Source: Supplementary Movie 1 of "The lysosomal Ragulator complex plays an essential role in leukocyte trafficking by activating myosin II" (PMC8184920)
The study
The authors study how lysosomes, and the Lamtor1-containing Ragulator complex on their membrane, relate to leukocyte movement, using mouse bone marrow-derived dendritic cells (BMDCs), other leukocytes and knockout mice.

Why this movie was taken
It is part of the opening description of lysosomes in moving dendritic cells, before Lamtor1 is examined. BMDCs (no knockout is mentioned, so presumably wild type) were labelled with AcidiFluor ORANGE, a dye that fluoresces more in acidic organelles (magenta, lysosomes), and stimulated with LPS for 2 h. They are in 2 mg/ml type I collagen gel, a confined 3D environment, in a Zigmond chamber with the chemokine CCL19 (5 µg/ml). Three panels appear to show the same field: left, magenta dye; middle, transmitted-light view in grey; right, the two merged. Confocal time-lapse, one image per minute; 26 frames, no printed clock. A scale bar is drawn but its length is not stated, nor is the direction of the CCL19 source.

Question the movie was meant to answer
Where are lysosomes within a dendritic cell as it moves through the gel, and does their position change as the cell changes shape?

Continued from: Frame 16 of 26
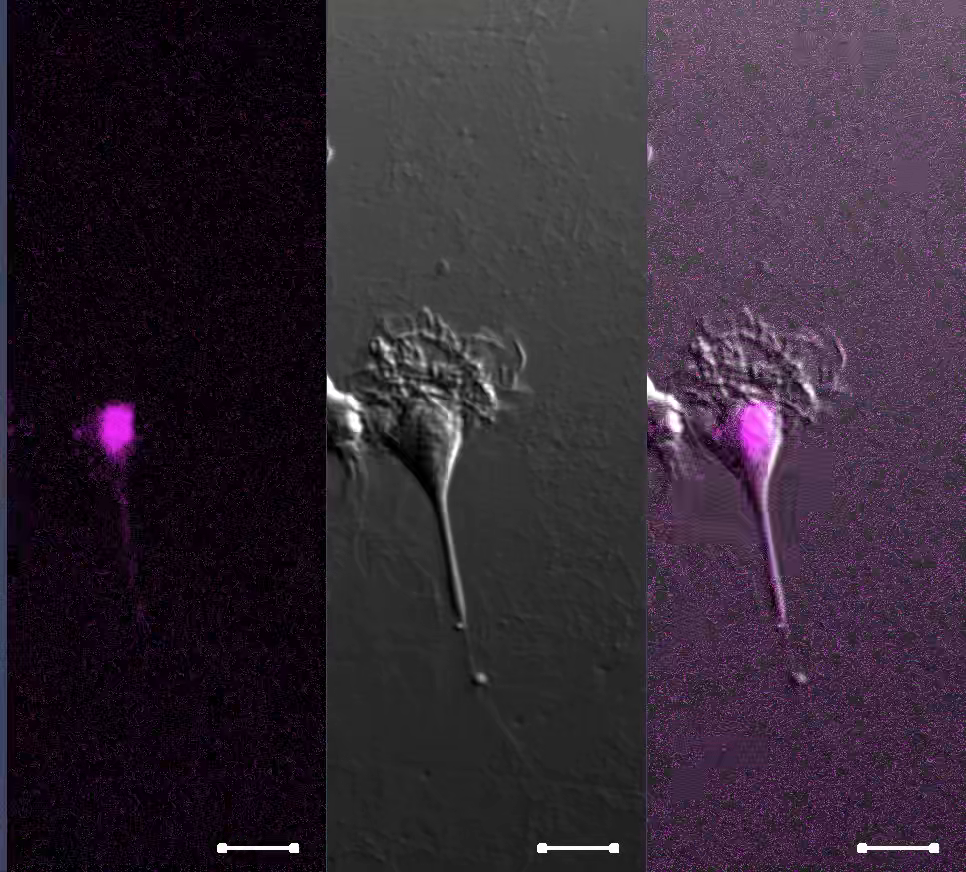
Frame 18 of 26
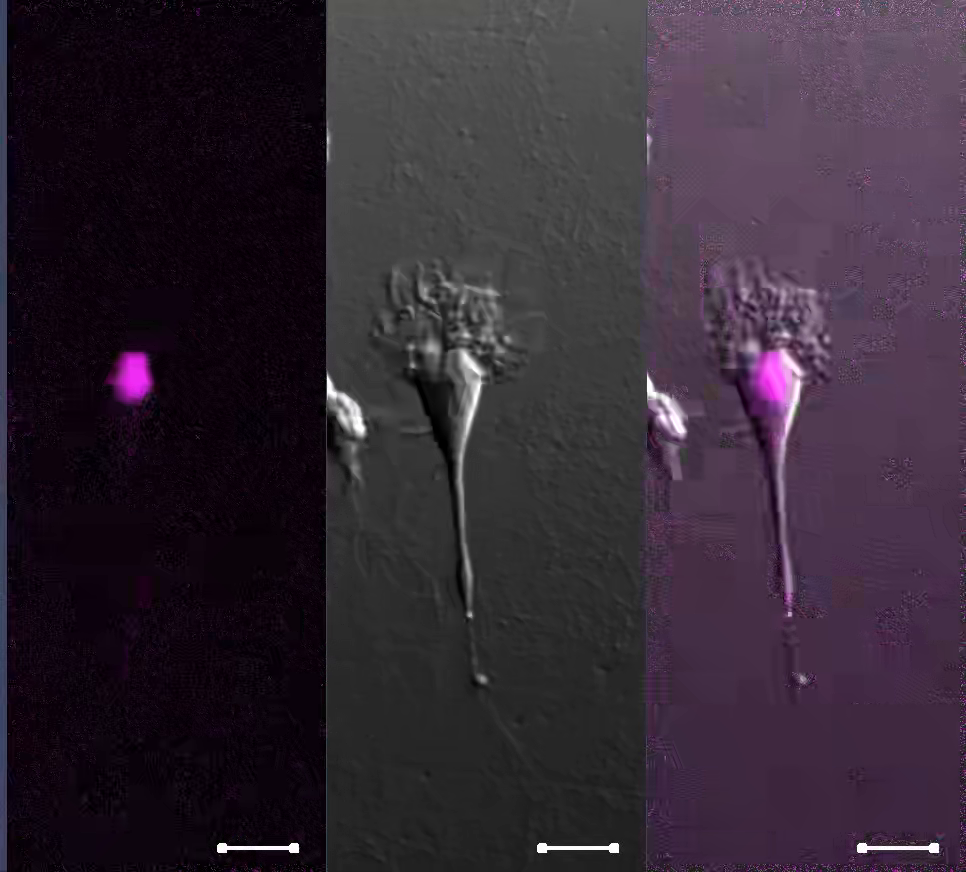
The dendritic cell keeps advancing, but its front and body take turns. In the first minute the veil gains almost nothing while the body pushes into its base; in the second the front jumps ahead by more than half a scale bar, as a narrower, deeper mass of ruffles. Actin assembly has probably refocused along the axis of travel. The body, now a slim cone, leaves the neighbour's side, and only thin strands remain in the gap, perhaps retraction fibres or collagen.

The terminal knob still holds while the bead creeps forward in both minutes. A spindle-shaped swelling appears just ahead of the bead, probably cytoplasm gathering as the tail is drawn in, though uneven stretching is possible.

The lysosomes move about two-thirds of a scale bar, slightly faster in the second minute. They remain one cluster in the body's front half, behind the veil. The long AcidiFluor streak fades along most of the tail, but a small patch stays visible inside the swelling. Some acidic organelles probably collect there with the cytoplasm rather than leaving the tail, though heavy compression means the fading itself cannot be read as organelle loss.

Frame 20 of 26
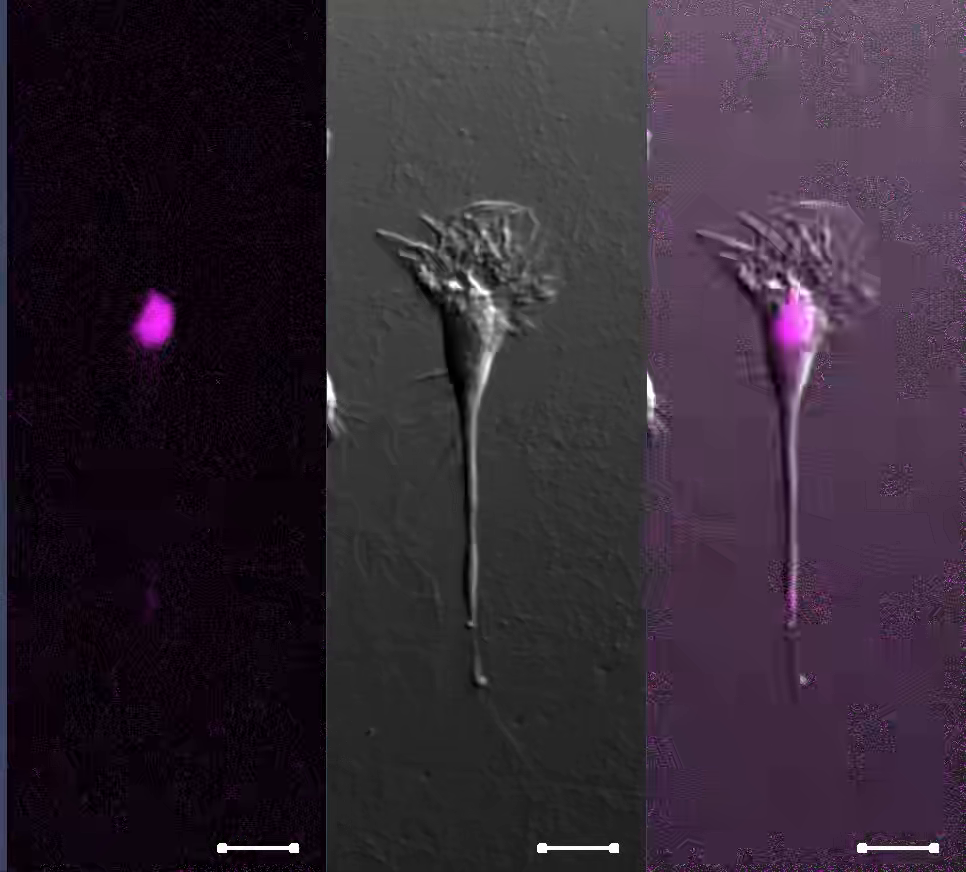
The dendritic cell advances as one unit, its veil reaching out first and its body following while turning slightly away from the neighbour. The front gains about 0.9 of a scale bar, roughly two-thirds of it in the first minute, as hooked, folded ruffles. These reorganise into a fan with straight ribs on the neighbour's side and a thin, curved sheet on the other, consistent with bundled and branched actin side by side.

The lysosome cluster moves about 0.8 of a scale bar at similar speed each minute, straight at first, then with the turn. It stays in the front half of the body, tapering toward the veil's base without clearly entering it.

The tail stretches and its swelling flattens, while the knob holds. The bead slips slightly backward in the second minute, so my steady emptying was overstated; cytoplasm may shift both ways. A faint AcidiFluor patch persists ahead of the bead, arguing against loss of the rear pool. The neighbour's end withdraws almost out of view.

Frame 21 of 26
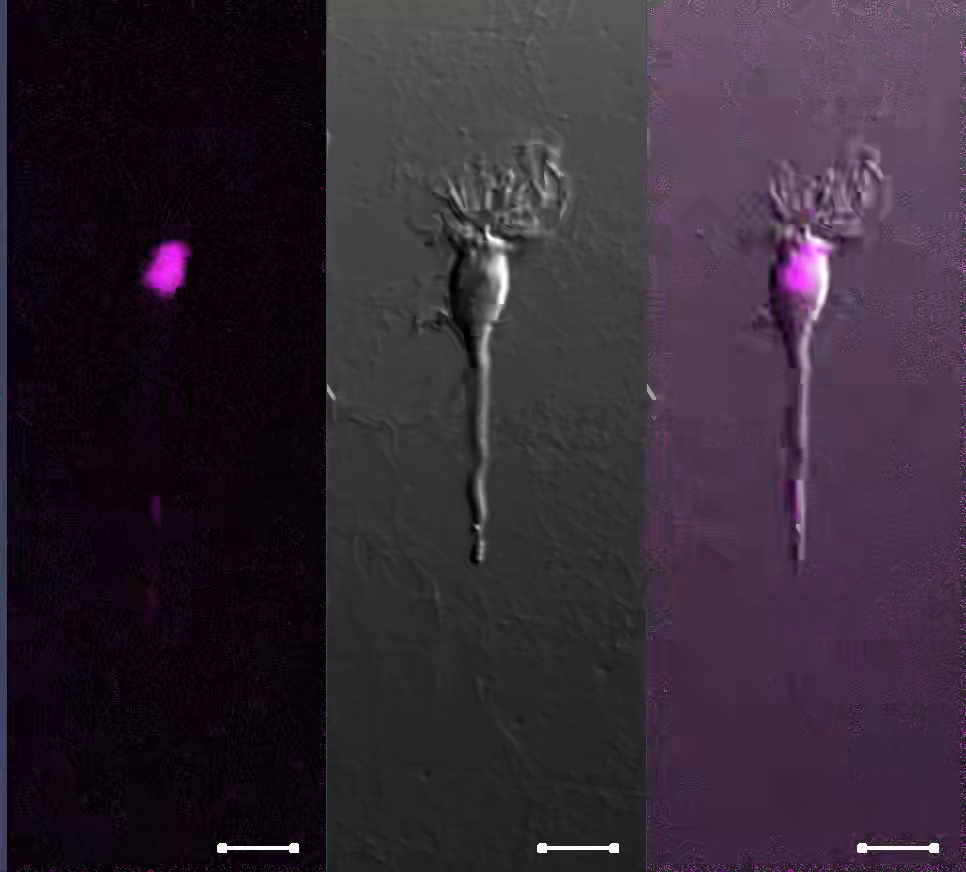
The dendritic cell finally lets go of its rear. The terminal knob, fixed for so long, comes free and travels about 1.7 scale bars in one minute. A thin line remains in the matrix where it sat; this line already ran away from the knob before release, so it is either the collagen strand that held the tip or a retraction fibre laid down earlier. The thread between knob and bead collapses to roughly half its length, and the freed tail is shorter, thicker and wavy, as expected when stretched cortex loses tension and recoils; myosin II contraction probably helps. The body relaxes from a cone into an ovoid as the tail shortens.

The front gains about 0.8 of a scale bar as looser, looped ruffles, and the lysosome cluster about 0.7, nearly twice its recent rate. Tail tension was therefore probably more of a brake than I allowed at frame 14, though a surge at the front could instead have pulled the tail loose.

The main cluster stays in the body's front half, behind the veil. The faint AcidiFluor patch just ahead of the bead comes forward with it, so these rear organelles are carried along by the tail rather than left behind.

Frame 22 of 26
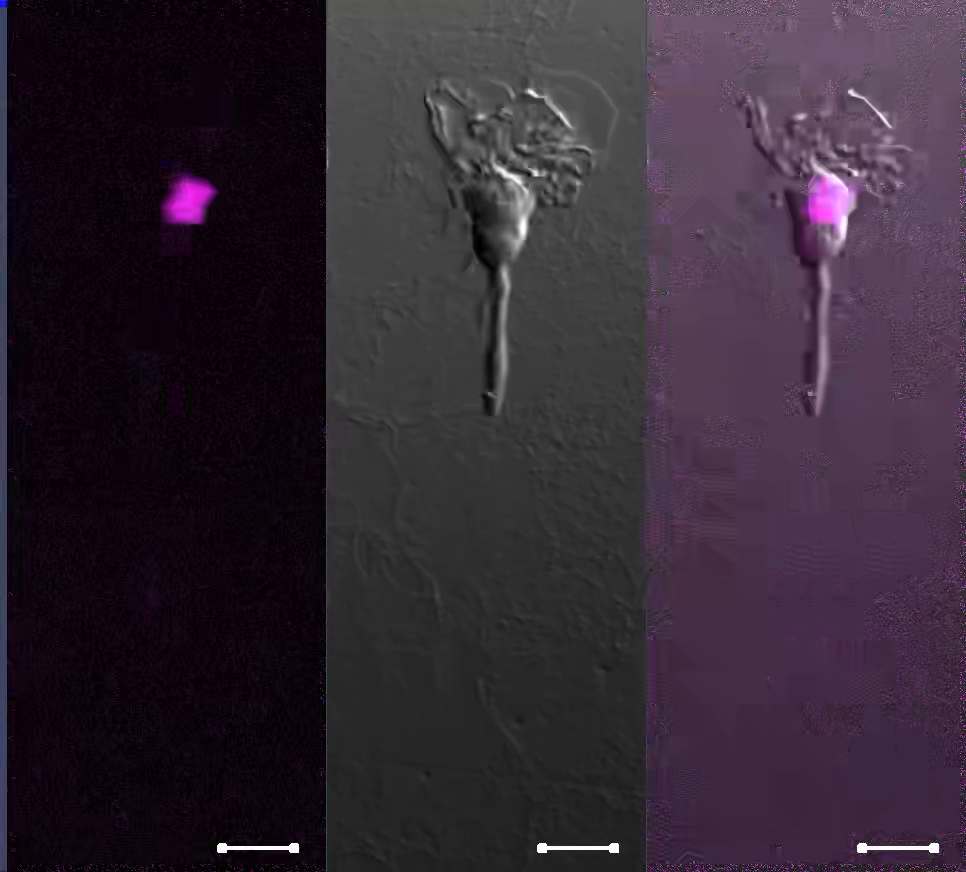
The dendritic cell keeps reeling in its freed tail while its body speeds up and closes slightly on its front. The tail tip travels nearly two scale bars, and the tail loses about a third of its length, shortening roughly as much as in the previous minute. Passive recoil would probably fade sooner, so sustained myosin II contraction of the rear cortex looks likelier, though slow viscoelastic relaxation is possible. The tail straightens and ends bluntly, its terminal knob largely absorbed. The body shortens and broadens behind the veil, perhaps as returning cytoplasm fills it.

The front gains about three-quarters of a scale bar, no more than in the previous minute, spreading as looped ruffles with a thin, smooth sheet on the side away from the neighbour. The body thus accelerates without a faster front, which fits the removal of a rear brake better than a stronger pull from ahead.

The lysosome cluster advances about 0.9 of a scale bar, veering toward that side. It stays in the body's front half, against the veil's base. The rear AcidiFluor patch is no longer distinct, but compression prevents calling it lost or merged with the cluster.

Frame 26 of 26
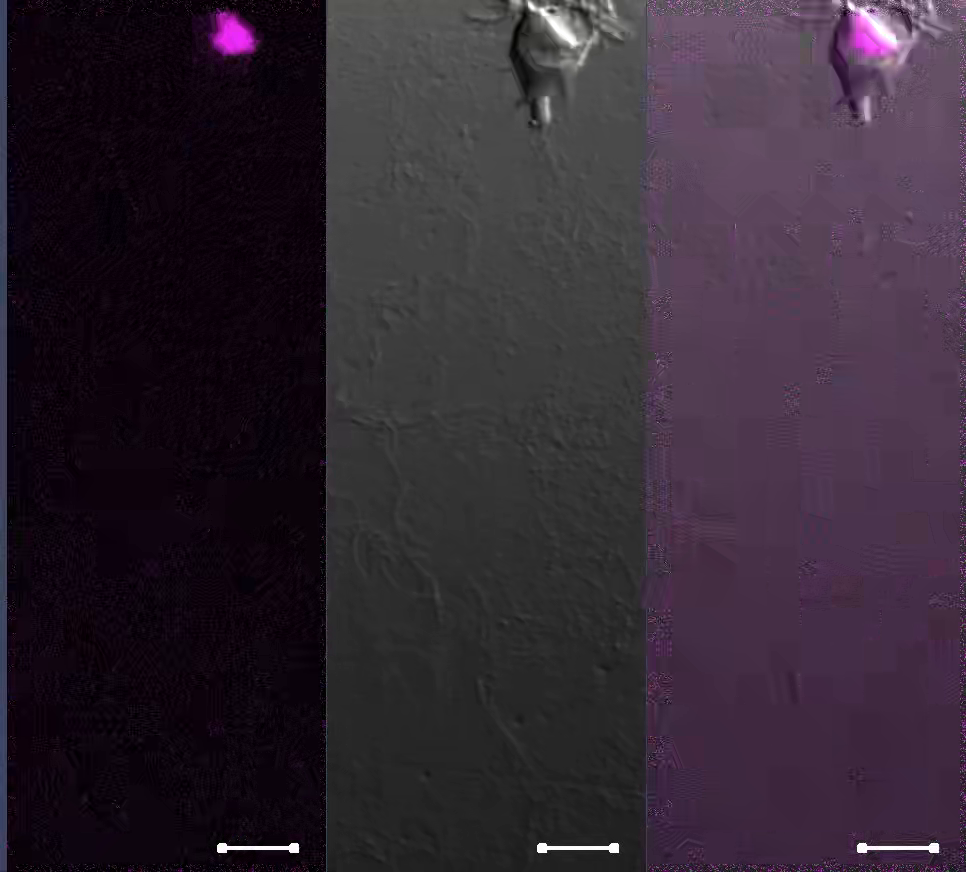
The dendritic cell finishes drawing in its rear and travels as a compact body behind its veil, with the front leaving view. The tail loses about four-fifths of its length and ends as a blunt stub. Tip travel falls from about 1.5 scale bars in the first minute to 0.6 in the last, and the shortening fades alongside. That decay makes slow viscoelastic recoil more plausible than I allowed at frame 22; myosin II may still contribute.

The lysosome cluster advances about 2.4 scale bars, fastest at first, then steadily near half a bar per minute, only slightly above its pace before release. Tail tension was therefore probably a modest brake, with part of the surge transient.

The cluster remains whole, just behind the veil's base. A faint AcidiFluor spot at the tail tip after one minute suggests that some rear organelles persisted. The main pool thus shifted within the body as shape changed, but never clearly entered the veil.

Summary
An LPS-activated dendritic cell pushes a veil into the collagen and draws its body and rear after it. In other work, actin assembly extends the front and myosin II contracts the rear; neither was labelled here. At 0 min the cell extended protrusions in several directions; by 2 min one broad veil led and the body followed. From about 4 to 19 min the tail tip stayed almost fixed, so the cell stretched into a cone with a long, thin tail. Its lysosome cluster covered only about 0.2 scale bars per minute from 4 to 13 min, then about 0.35–0.4. The front meanwhile kept rebuilding as ruffles, fingers and sheets. Between 19 and 20 min the tail tip came free, and by 25 min the tail had shortened to a stub, while the cluster averaged about 0.65 bars per minute. The cluster travelled roughly ten scale bars overall as one compact group, and faint acidic signal also appeared along the tail.

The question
The movie answers this partly. The main lysosome pool always lay in the cell body, behind the veil and without clear signal inside it (frames 1, 5, 14, 20, 26). It kept roughly 1.4–1.9 scale bars behind the leading margin throughout, so its place along the cell changed mainly because the rear changed. It lay about two-thirds of the way back in frames 1 and 3, only a quarter of the way back when the tail was longest (frame 20), and nearer 40% as the tail retracted (frames 22–23). Within the body it sat in the front-to-middle part in frame 3, filled the tail-side body in frames 7–9 and held the front half from frame 14. As the cell elongated, a minor AcidiFluor pool became visible in the tail (frames 8–21), first as a streak and then as a patch near its far end. In LPS-treated dendritic cells in microchannels, a large lysosome cluster lies at the rear (PMC8487646); here "rear" depends on definition, because the main pool is behind the protruding front but ahead of the tail. One fully visible cell, an unlabelled nucleus and heavy compression limit the answer; causation is untested.

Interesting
First, acidic organelles occupied the held tail, with a patch just ahead of its bead from about 17 min that moved forward after release. They might promote contraction there, since lysosomal calcium release through TRPML1 activates myosin II at the dendritic cell rear (PMC8487646), or simply be trapped in a narrow tube. I am fairly confident of the pool, not of its role. Imaging lysosomes with a myosin II reporter, then repositioning them by inducible motor recruitment, would test this.

Second, the body sped up around tail release without a lasting increase in front speed, suggesting that anchorage acts as a modest brake. Confidence is moderate, because a single release was seen and much of the surge was transient. In the companion gel movies, other wild-type cells also stretch thin tails and then shorten, whereas some Lamtor1−/− cells keep long tails for many minutes; I judged these by eye. Laser-cutting the tail, with and without myosin II inhibition, would separate tension, recoil and contraction.

Third, lysosomes stayed out of the veil despite its constant remodelling. Dense actin may exclude them, or microtubules may hold them near the organising centre. That centre mostly lies behind the nucleus in migrating dendritic cells, and microtubule loss in remote protrusions triggers their contraction (PMC7265309), so a nuclear and centrosome label is needed here. Their absence is fairly secure for bright organelles, but weakly acidic ones could be missed. LAMP1 imaging with microtubule labelling, then Arp2/3 inhibition or microtubule depolymerisation, would distinguish these.

